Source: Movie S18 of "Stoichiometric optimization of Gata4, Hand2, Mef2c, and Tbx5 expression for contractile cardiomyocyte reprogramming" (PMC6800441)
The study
The authors use retroviruses to express the cardiac transcription factors Gata4 (G), Hand2 (H), Mef2c (M) and Tbx5 (T) in mouse embryonic fibroblasts. They vary which factors are delivered and their order in a single 2A-linked construct, which changes the relative protein levels, then test how far the cells take on heart muscle features.

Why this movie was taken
It belongs to a set comparing three conditions: M-G-T, M-G-T plus a separate Hand2 virus, and M-G-T-H. This one is the M-G-T condition (three factors in one construct, no Hand2), in fibroblasts from wild type mice, kept in induction medium containing Tgf-β inhibitors and filmed live at day 18 after transduction with a 20X objective. It is a single greyscale field that looks like transmitted light (phase contrast); there is no fluorescent marker, so brightness does not report any protein or calcium. No clock or scale bar is visible, and the frame interval is not stated. Many frames in the file are repeats.

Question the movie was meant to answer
Do any cells in this field contract spontaneously, and if so, where and with what rhythm?

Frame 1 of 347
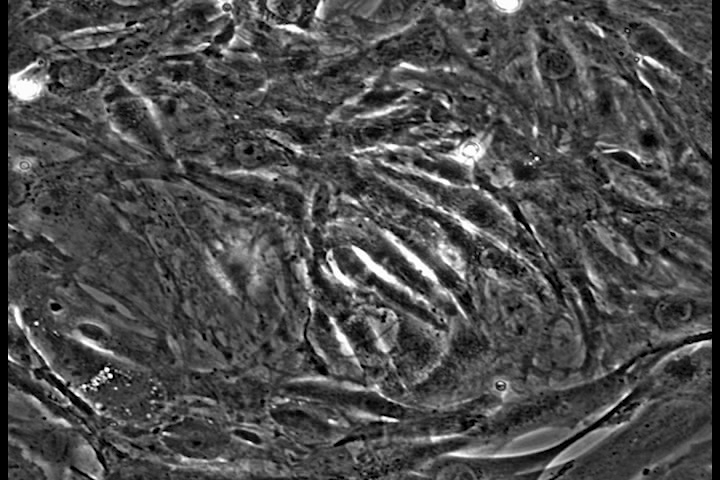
This culture is a crowded sheet of mouse embryonic fibroblasts, 18 days after a retrovirus gave them Mef2c, Gata4 and Tbx5 from one construct. In heart muscle, these factors act together on genes for sarcomere proteins, ion channels and calcium handling. A cell beats only when those parts are linked: a membrane depolarization or spontaneous calcium release raises cytosolic calcium, calcium binds troponin, myosin pulls on actin, and the cell relaxes as SERCA and the sodium-calcium exchanger clear the calcium. The Tgf-β inhibitors oppose the myofibroblast programme, which in other studies holds reprogramming back. The movie tests whether Mef2c, Gata4 and Tbx5 without added Hand2 can complete that chain.

The cells are now confluent and mixed in form. Many remain broad and thin, with round nuclei and visible nucleoli, as fibroblasts do. Near the centre, elongated cells or cell ridges lie in parallel, and their strong phase-bright edges suggest they are thicker than their neighbours. Such alignment could favour a shared pull, but crowded fibroblasts also align, and no striations are resolved, so their identity is open. A few bright, rounded cells are probably detaching, dying or dividing. One still frame cannot show beating; rhythmic shortening and recoil would.

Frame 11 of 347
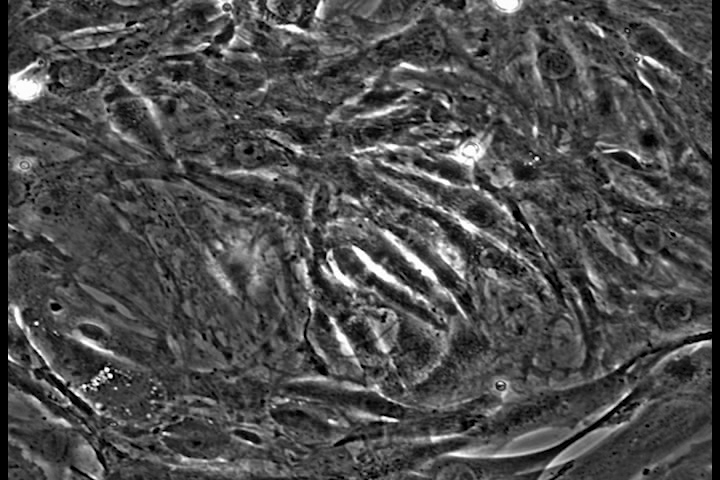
The central cells are already contracting by the end of this interval. At first they are relaxed. Then the outermost ridge shortens slightly along its length, and the granular cell lying between that ridge and the fan of elongated cells begins a stronger pull: its contents and the bright granular patch at its lower end are drawn inward along the cell. The broad fibroblasts on either side do not move, so this is a local contraction and not a stage or focus shift.

Stress-fibre tension builds in fibroblasts over minutes, whereas here the cell goes from rest to an obvious pull between two successive images. That speed fits a calcium rise that lets myosin engage actin all at once, as in a cardiac-like cell, although no calcium or membrane signal is recorded. The still phase before it would then be diastole, with troponin-tropomyosin holding myosin off. Whether the ridge and the granular cell share one trigger or only coincide cannot be told from a single beat, and a relaxation is still needed to show that the pull is reversible.

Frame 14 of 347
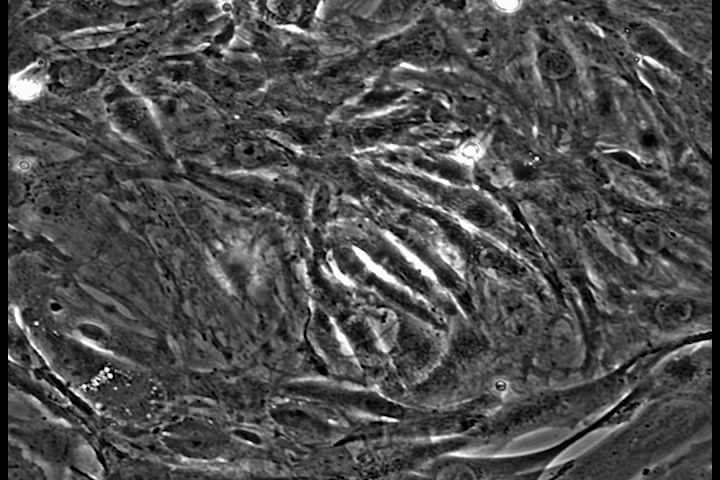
The granular cell between the outermost ridge and the fan reaches full contraction. Its two ends are drawn toward its middle, so the middle stretch of the cell shortens by about 4% along its long axis, and the bright patch is pulled up and inward with it. Movement toward the middle from both ends identifies this cell as the source of force: a cell tugged by a neighbour would shift in one direction. The fan and the tissue beyond the patch are drawn a smaller distance and are therefore probably passive.

One frame in mid-interval shows fine alternating lines here because it weaves together the images before and after the movement. The surrounding fibroblasts stay put. The cell is still shortened at the end, so relaxation has not begun.

In a heart muscle cell this is systole, with calcium on troponin and sarcomeres shortening together. The shape change fits that, but sarcomeres are not resolved. The neighbouring ridge is also near its own small shortening, and its timing relative to this cell needs further beats to interpret.

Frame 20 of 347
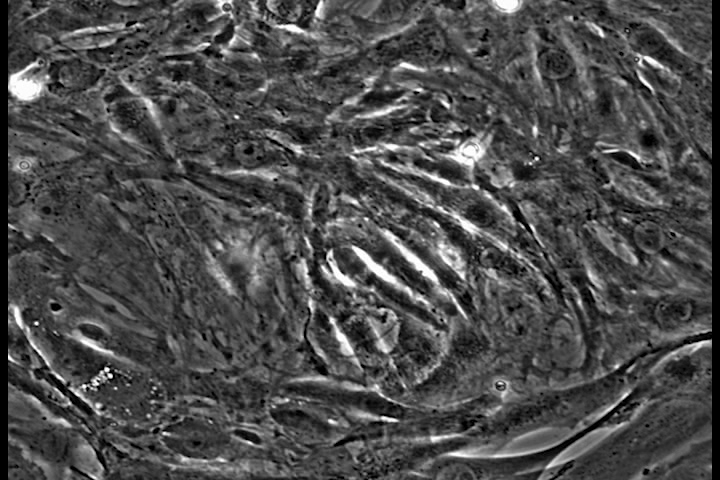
The granular cell relaxes while a second site below the ridges starts to contract, so the activity passes through two phases at different places. The granular cell's contents and bright patch return to their resting positions by the end. This completes a contraction and release within only a few distinct images. Such full recovery fits calcium being pumped away and elastic neighbours restoring length, and argues against crawling.

Meanwhile a narrow cell running under the second ridge gives a quick pull, and just after it the interior of the large rounded cell below begins to slide away from the ridges toward its curved border, where the cytoplasm bunches and looks coarser. The surrounding cells are sharp and still, so the coarsening is movement and not focus.

The sequence could be excitation spreading from cell to cell, or one cell's pull stretching and triggering the next. It could equally be separate pacemakers that happen to fire in this order. One pass cannot separate these.

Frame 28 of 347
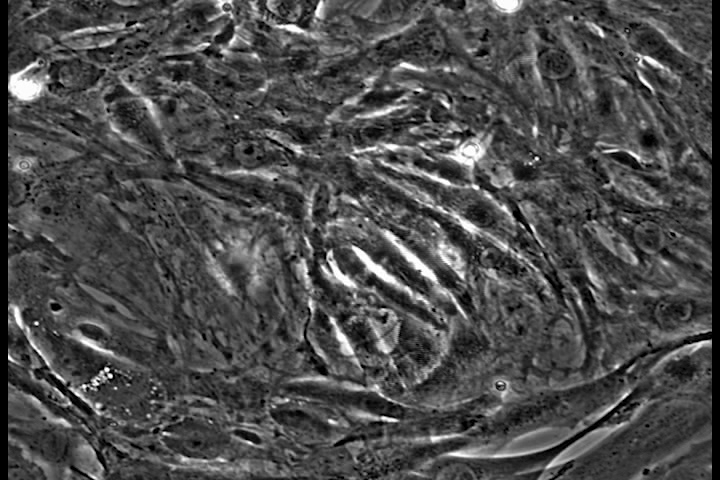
The large rounded cell reaches its peak contraction, and the ridges begin their next beat before it has let go. The rounded cell's interior is drawn toward the curved border while material just inside that border moves the opposite way, so the cytoplasm converges there and the cell shortens actively. It holds this state over more than one image, a slower and longer contraction than that of the granular cell, which now rests.

Near the end the outermost ridge, which had relaxed fully, starts to shorten again. The last frame weaves together images before and after this change, which is why fine lines cross the ridges and the rounded cell.

The granular cell stays still while the ridge beats, which shows that the two are not bound to a common trigger, although they moved together earlier. Longer contraction in the rounded cell could reflect slower calcium removal or a softer attachment, both guesses. In either case, neighbouring cells here appear to run their own excitation cycles.

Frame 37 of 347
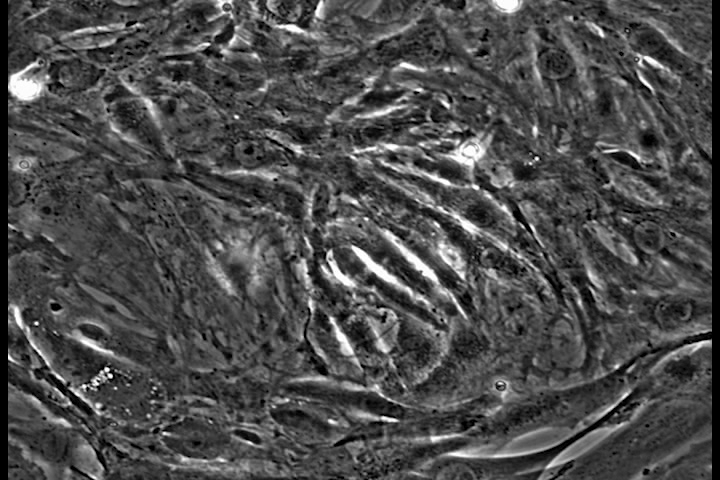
The large rounded cell relaxes, and the ridges complete a full beat of their own. The ridge peak comes first: the two ends of the outermost ridge are drawn toward each other, shortening its upper half by roughly 3 to 4%, and by the end it has lengthened again. Over the same interval the rounded cell's bunched cytoplasm spreads back to its resting pattern and its coarse texture fades. The granular cell beside the fan remains at rest throughout.

Both movements reverse completely, as expected if calcium removal frees actin from myosin and stretched neighbours restore cell length. The rounded cell takes longer to relax than the granular cell did, so the speed of contraction and release differs between cells only a cell width apart. That could reflect different amounts of SERCA and sodium-calcium exchange, or different amounts and order of myofibrils; the movie cannot say which. The ridge peak comes about 16 file frames after the previous one, which gives a first estimate of its beat interval.

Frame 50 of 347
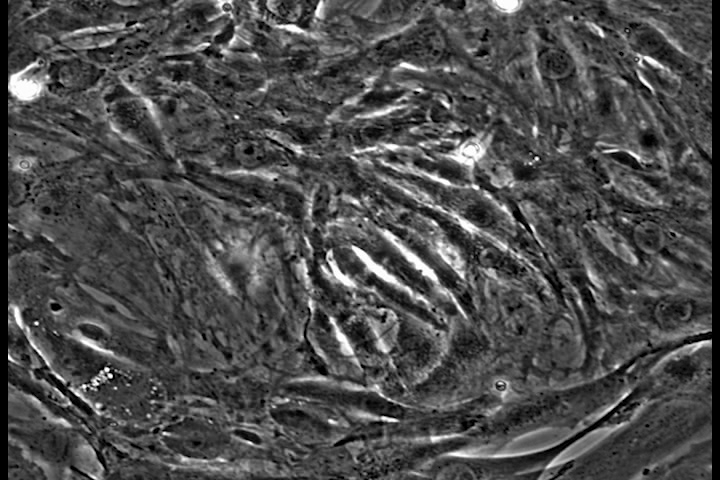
Two cells beat in turn: the ridges first, then the granular cell. The outermost ridge shortens and begins to lengthen, again about 16 file frames after its previous peak, so its rhythm is becoming regular. Only as the ridge lets go does the granular cell pull, going from near rest to almost full contraction between successive images. Its ends converge as in its first beat, and its bright patch is drawn inward. It is still contracted at the end.

The granular cell was last fully contracted about 36 file frames earlier, so it beats much less often than the ridges. A ridge beat passed without it in between. The two therefore are not locked one to one, which weakens electrical coupling as the explanation of their earlier coincidence; independent pacemaking is simpler, though block of every other impulse is possible. The rounded cell below and the outlying fibroblasts are quiet. Repetition at the same site with the same convergent shape makes contraction by a cardiac-like cell much more likely than organelle motion.

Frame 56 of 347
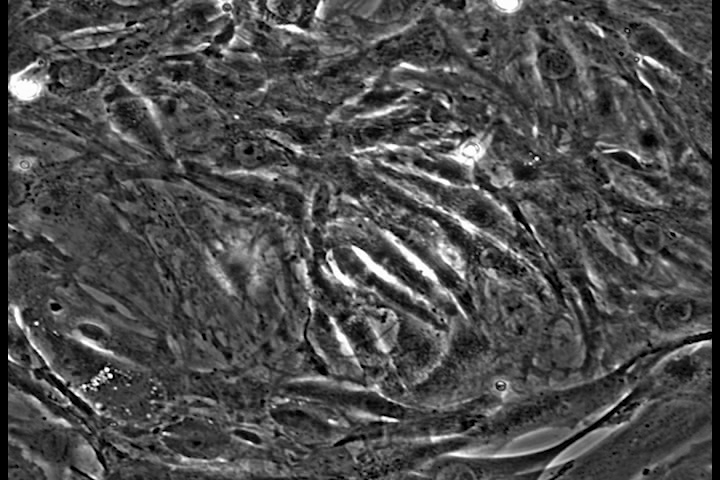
The granular cell holds its contraction and then relaxes. At first its ends remain drawn inward and its bright patch compact. By the end about two thirds of that shortening has been recovered and the patch has moved back outward, so the change seen here is release and not a new pull. The ridges are meanwhile at their longest, between beats, and the large rounded cell stays at rest.

Falling calcium would let troponin-tropomyosin block myosin again, with stretched neighbours and adhesions pulling the cell back to length; only the mechanical half of this is visible. The rounded cell does not follow with a contraction of its own so far, although it did after the granular cell's first beat. If it stays quiet, the earlier sequence was either chance or a connection that does not conduct every impulse. The fibroblasts farther out do not move, so whatever tension is generated is absorbed within a few cell widths.

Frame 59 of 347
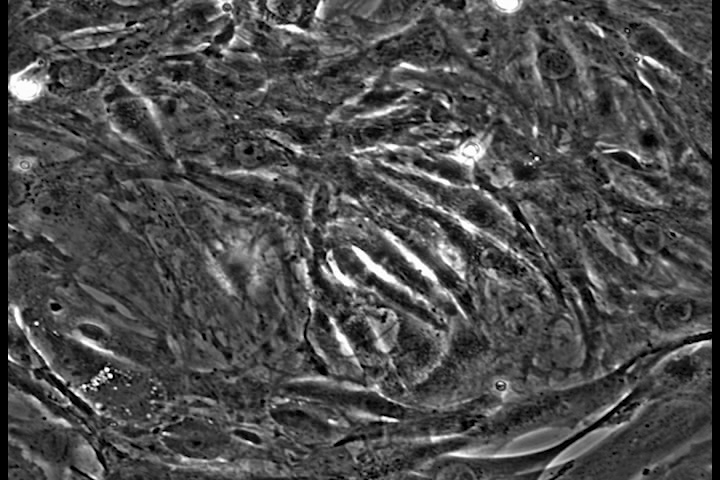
The granular cell finishes relaxing while the ridges start their next beat. By the end the granular cell's contents and bright patch are back in their resting places, and the outermost ridge is shortening again along its length. The lines that cross the ridge edges partway through come from a frame that weaves the earlier and later images together, and they lie on both moving cells for that reason.

The opposite phases of these two neighbours, one releasing as the other pulls, show that separate contractile units lie side by side. If one cell merely dragged the other, they would move together and stop together. The granular cell has now completed a second full contraction and recovery. The large rounded cell has not followed it this time, so its earlier response was not obligatory. Calcium is not reported, so whether an impulse reached that cell without producing force cannot be told.

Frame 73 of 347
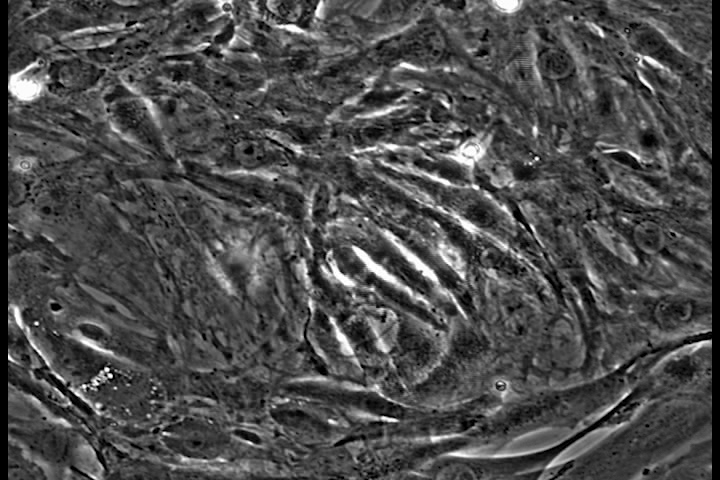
The ridges complete another beat, and the narrow cell under the second ridge then begins to contract. The outermost ridge is shortest near the start, about 16 file frames after its previous peak, and lengthens fully afterwards. The granular cell beside the fan rests throughout. Toward the end, material under the second ridge starts to slide along the cell in a quick pull, as it did once early on; faint lines there come from a frame that blends images before and after it. The ridges themselves are relaxed at that moment, which marks this as a further contractile unit.

Stronger lines also appear beside a broad, round-nucleated cell toward the upper edge of the sheet, but they come from a blurred bright particle that jitters over it. The cell's nucleus does not shift. The particle is probably floating debris and is not evidence of a second beating area.

Separate timing in cells that touch suggests weak electrical coupling, with each cell reaching threshold on its own.

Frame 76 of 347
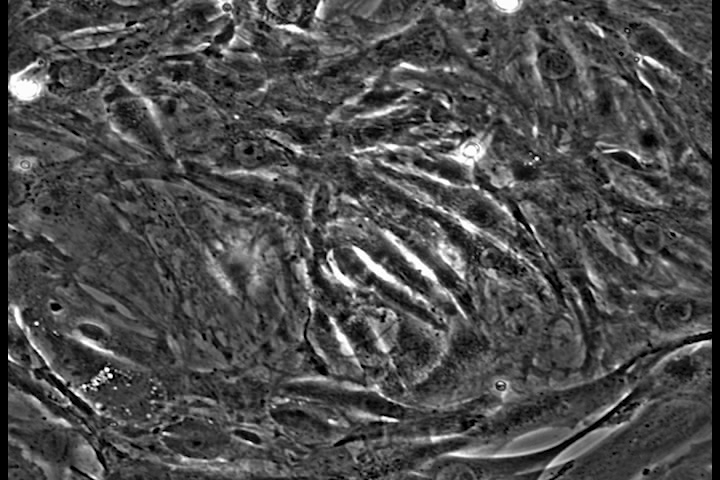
The narrow cell under the second ridge is at the height of its contraction, and the ridges begin to shorten again before it has relaxed. Its contents are still displaced at the end, so recovery lies ahead. The interior of the large rounded cell below is drawn back toward the ridges, the reverse of the direction it takes when it contracts itself. It also does not bunch at its curved border. It is therefore probably being stretched passively by its neighbour and not firing.

This distinction matters for reading the field: movement in one cell need not mean force from that cell. The granular cell beside the fan stays at rest.

The narrow cell moved in a similar way once before, when the rounded cell did contract just afterwards. Here the pull reaches the rounded cell mechanically but, within this interval, brings no contraction. So stretch alone does not reliably trigger it, and an electrical link, if there is one, did not carry this beat.

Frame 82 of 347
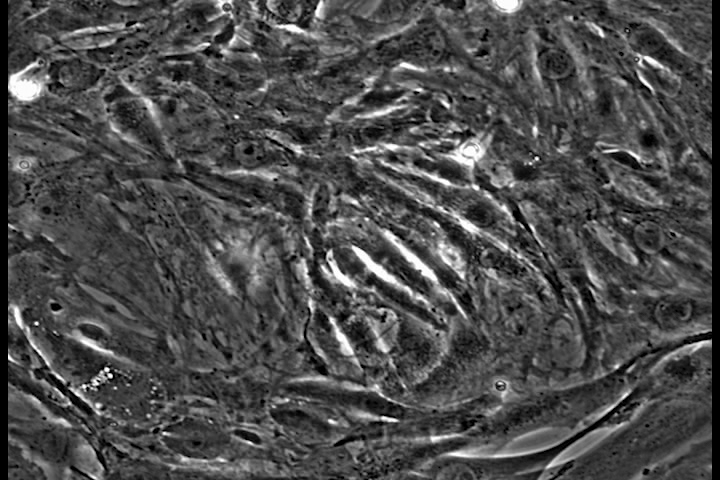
The ridges reach another peak of shortening and begin to relax, about 17 file frames after the last, which keeps their rhythm nearly constant. The narrow cell under the second ridge lets go over the same interval, and the large rounded cell, which it had stretched, slides back most of the way toward its resting position. At the end a cell of the fan with a dark oval nucleus makes a small pull at its end farther from the ridges, less than a third as large as the granular cell's beats.

The granular cell and its bright patch are still, and the patch's outline changes no more than flicker. The fan cell's movement is therefore not passed on from the granular cell, which had tugged on it before; it probably contracts weakly by itself, though a neighbour outside the ridges could be pulling it.

Steady pacing in the ridges while the others fire rarely fits cells with different excitability. Spontaneous sarcoplasmic reticulum calcium release or membrane pacemaker currents could set the faster rhythm; neither is measured.

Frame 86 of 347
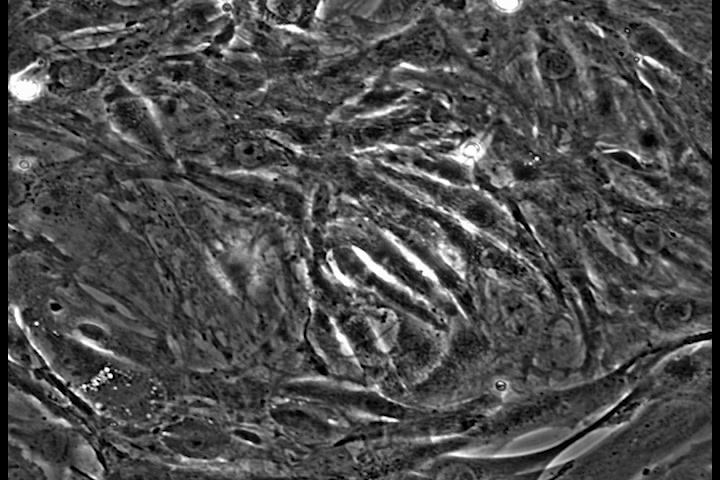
The ridges relax to their resting length, while the fan cell with the dark oval nucleus stays slightly contracted at its far end. At the same time a slim cell flanking the large rounded cell, on the side away from that cell's curved border, makes a small, brief shift along its length. The granular cell and its bright patch rest throughout, with no measurable displacement.

Small movements in the fan cell and the slim cell happen while the strongest contractor is silent, so they are not its echo. Each may be a weakly contractile cell with few or poorly aligned myofibrils, which would shorten little against firm neighbours. Partial reprogramming would give such a range, since cells can differ in how much of the factors they received and in how far sarcomere genes are switched on; that is a guess here. The outlying fibroblasts remain motionless, so contraction is still confined to this cluster.

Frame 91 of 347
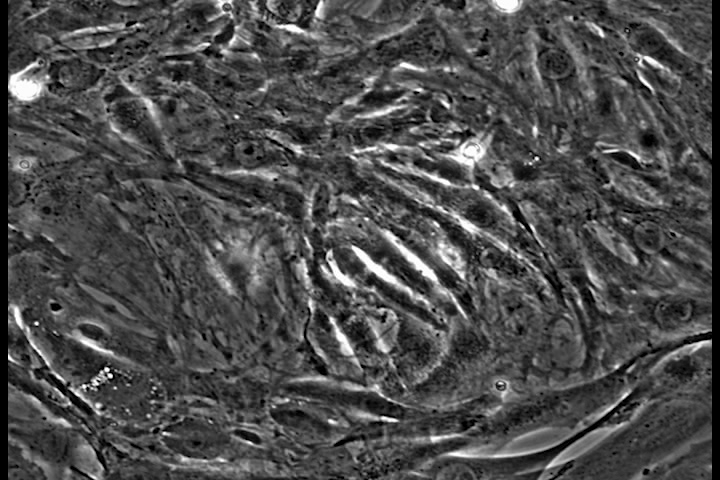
The fan cell and the slim cell beside the rounded cell relax, and the ridges pass through their longest state and begin to shorten again. The fan cell's far end slides back to where it rested before its pull, which makes a brief contraction more likely than creeping. The ridges continue their cycle without a pause. The granular cell and the large rounded cell stay at rest.

The lines beside the broad, round-nucleated cell near the upper edge again come from the blurred particle, which is wandering more widely now; the nucleus underneath does not move. The halo of the bright rounded cell at the fan's upper edge also jitters slightly, as a loosely attached cell would. Neither is timed to any contraction, so they give no support for coupling to a distant site.

The granular cell has now been quiet for far longer than one ridge interval. If impulses pass between the two, most of them fail to bring it to threshold.

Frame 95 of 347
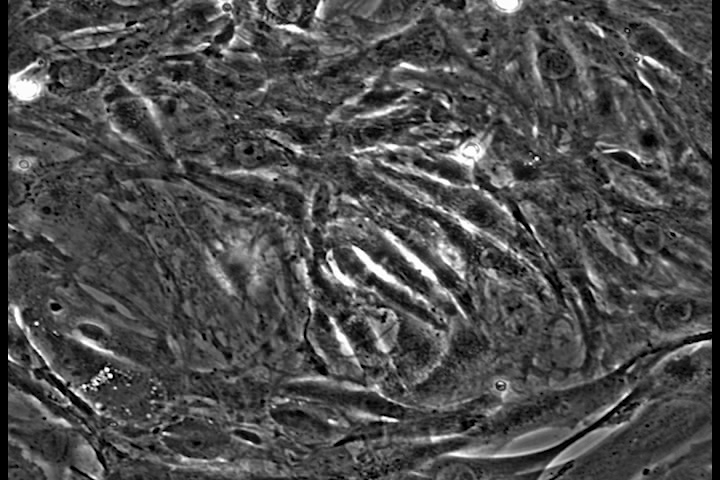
The ridges contract again, going from nearly relaxed to strongly shortened within this interval. Both ends of the outermost ridge are drawn toward each other by about the same amount as in earlier beats. This peak comes about 17 file frames after the previous one. With so steady an interval and so constant a size, the ridge behaves as an automatic cell that reloads in the same way each cycle.

The granular cell is still close to rest, and the rounded cell is quiet, so the ridge beat does not recruit either of them at once. The surrounding fibroblasts do not move. In cultured heart muscle cells, good electrical coupling pulls neighbours to a common rhythm, so continued independence here suggests few or poorly conducting gap junctions, though differences in excitability would also allow it. Connexins are not shown, and mechanical coupling alone evidently transmits too little strain to trigger a neighbour each time.

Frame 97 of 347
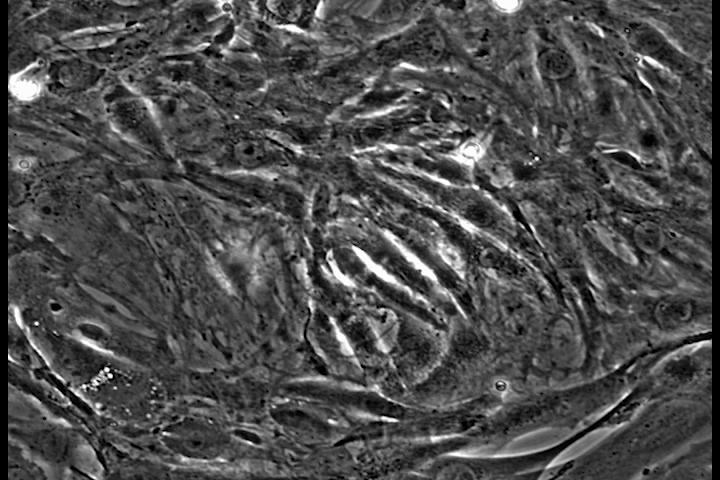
The granular cell begins its next contraction while the ridges are still shortened. Its contents and bright patch start to move inward from both ends, about halfway to the position they took in its earlier beats, and the nucleated fan cell beside it is drawn a little with it. The large rounded cell and the outlying fibroblasts do not move.

The same convergent pattern returns after a long quiet phase. This shows that the cell can rest with little drift and then be reactivated, as a repeated calcium release would allow.

The ridges and the granular cell also overlapped in their first contractions, but in the granular cell's second beat the ridges were letting go as it pulled. The order is therefore not fixed, and coincidence of two different rhythms explains it without a shared trigger. Stretch from the ridge could still bias when the granular cell fires, a possibility these few beats cannot exclude.

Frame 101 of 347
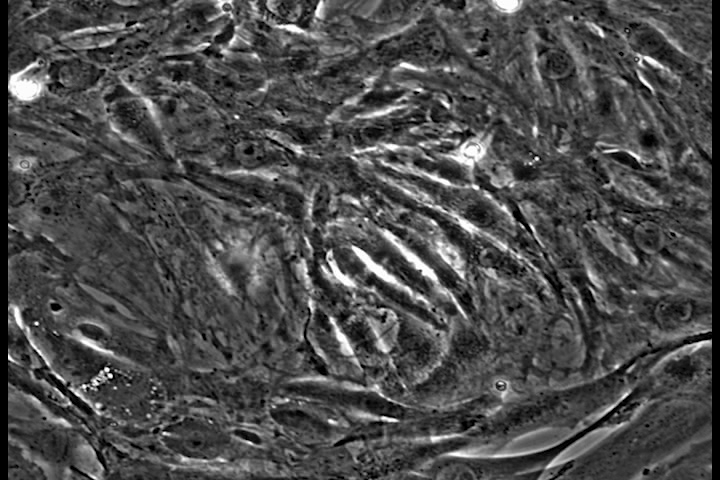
The granular cell reaches full contraction for the third time. Its ends converge, shortening its middle stretch by 4 to 5%, and the bright patch is again drawn up and inward. The fan and the tissue beyond the patch follow by smaller amounts. The ridges are relaxing from their own beat, and the large rounded cell has not moved.

The size and shape of this contraction closely match the first two, so the cell activates much the same machinery each time. Its timing does not match so well: this peak falls about 50 file frames after the second, which itself came about 37 after the first. Irregular intervals between near-identical beats point to an unstable trigger more than to a failing contractile apparatus. Irregular spontaneous calcium release or a pacemaker close to threshold would do this; neither is measured.

The bright rounded cell at the fan's upper edge shifts by a tiny fraction of its width, but it also jitters when these cells rest, so it is no marker of the pull.

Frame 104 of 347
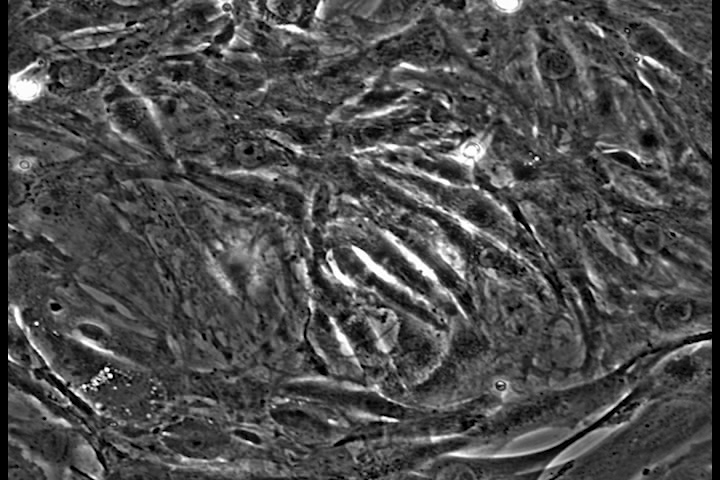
The granular cell starts to relax, and the large rounded cell starts to contract. About a third to a half of the granular cell's shortening is recovered by the end, so it has not yet returned to rest. The ridges are nearly back to their relaxed length. In the rounded cell, the interior has begun to slide toward the curved border, the direction it takes in its own contraction.

The lines in this interval belong to a frame that weaves the images on either side of the movement. They cross the granular cell because it is lengthening. Those beside the broad, round-nucleated cell near the upper edge come from the jittering particle and not from a moving cell.

The rounded cell also followed the granular cell's first beat with a similar short delay, but not its second. An impulse that crosses only on some beats would explain this, as would two slow rhythms that happen to line up.

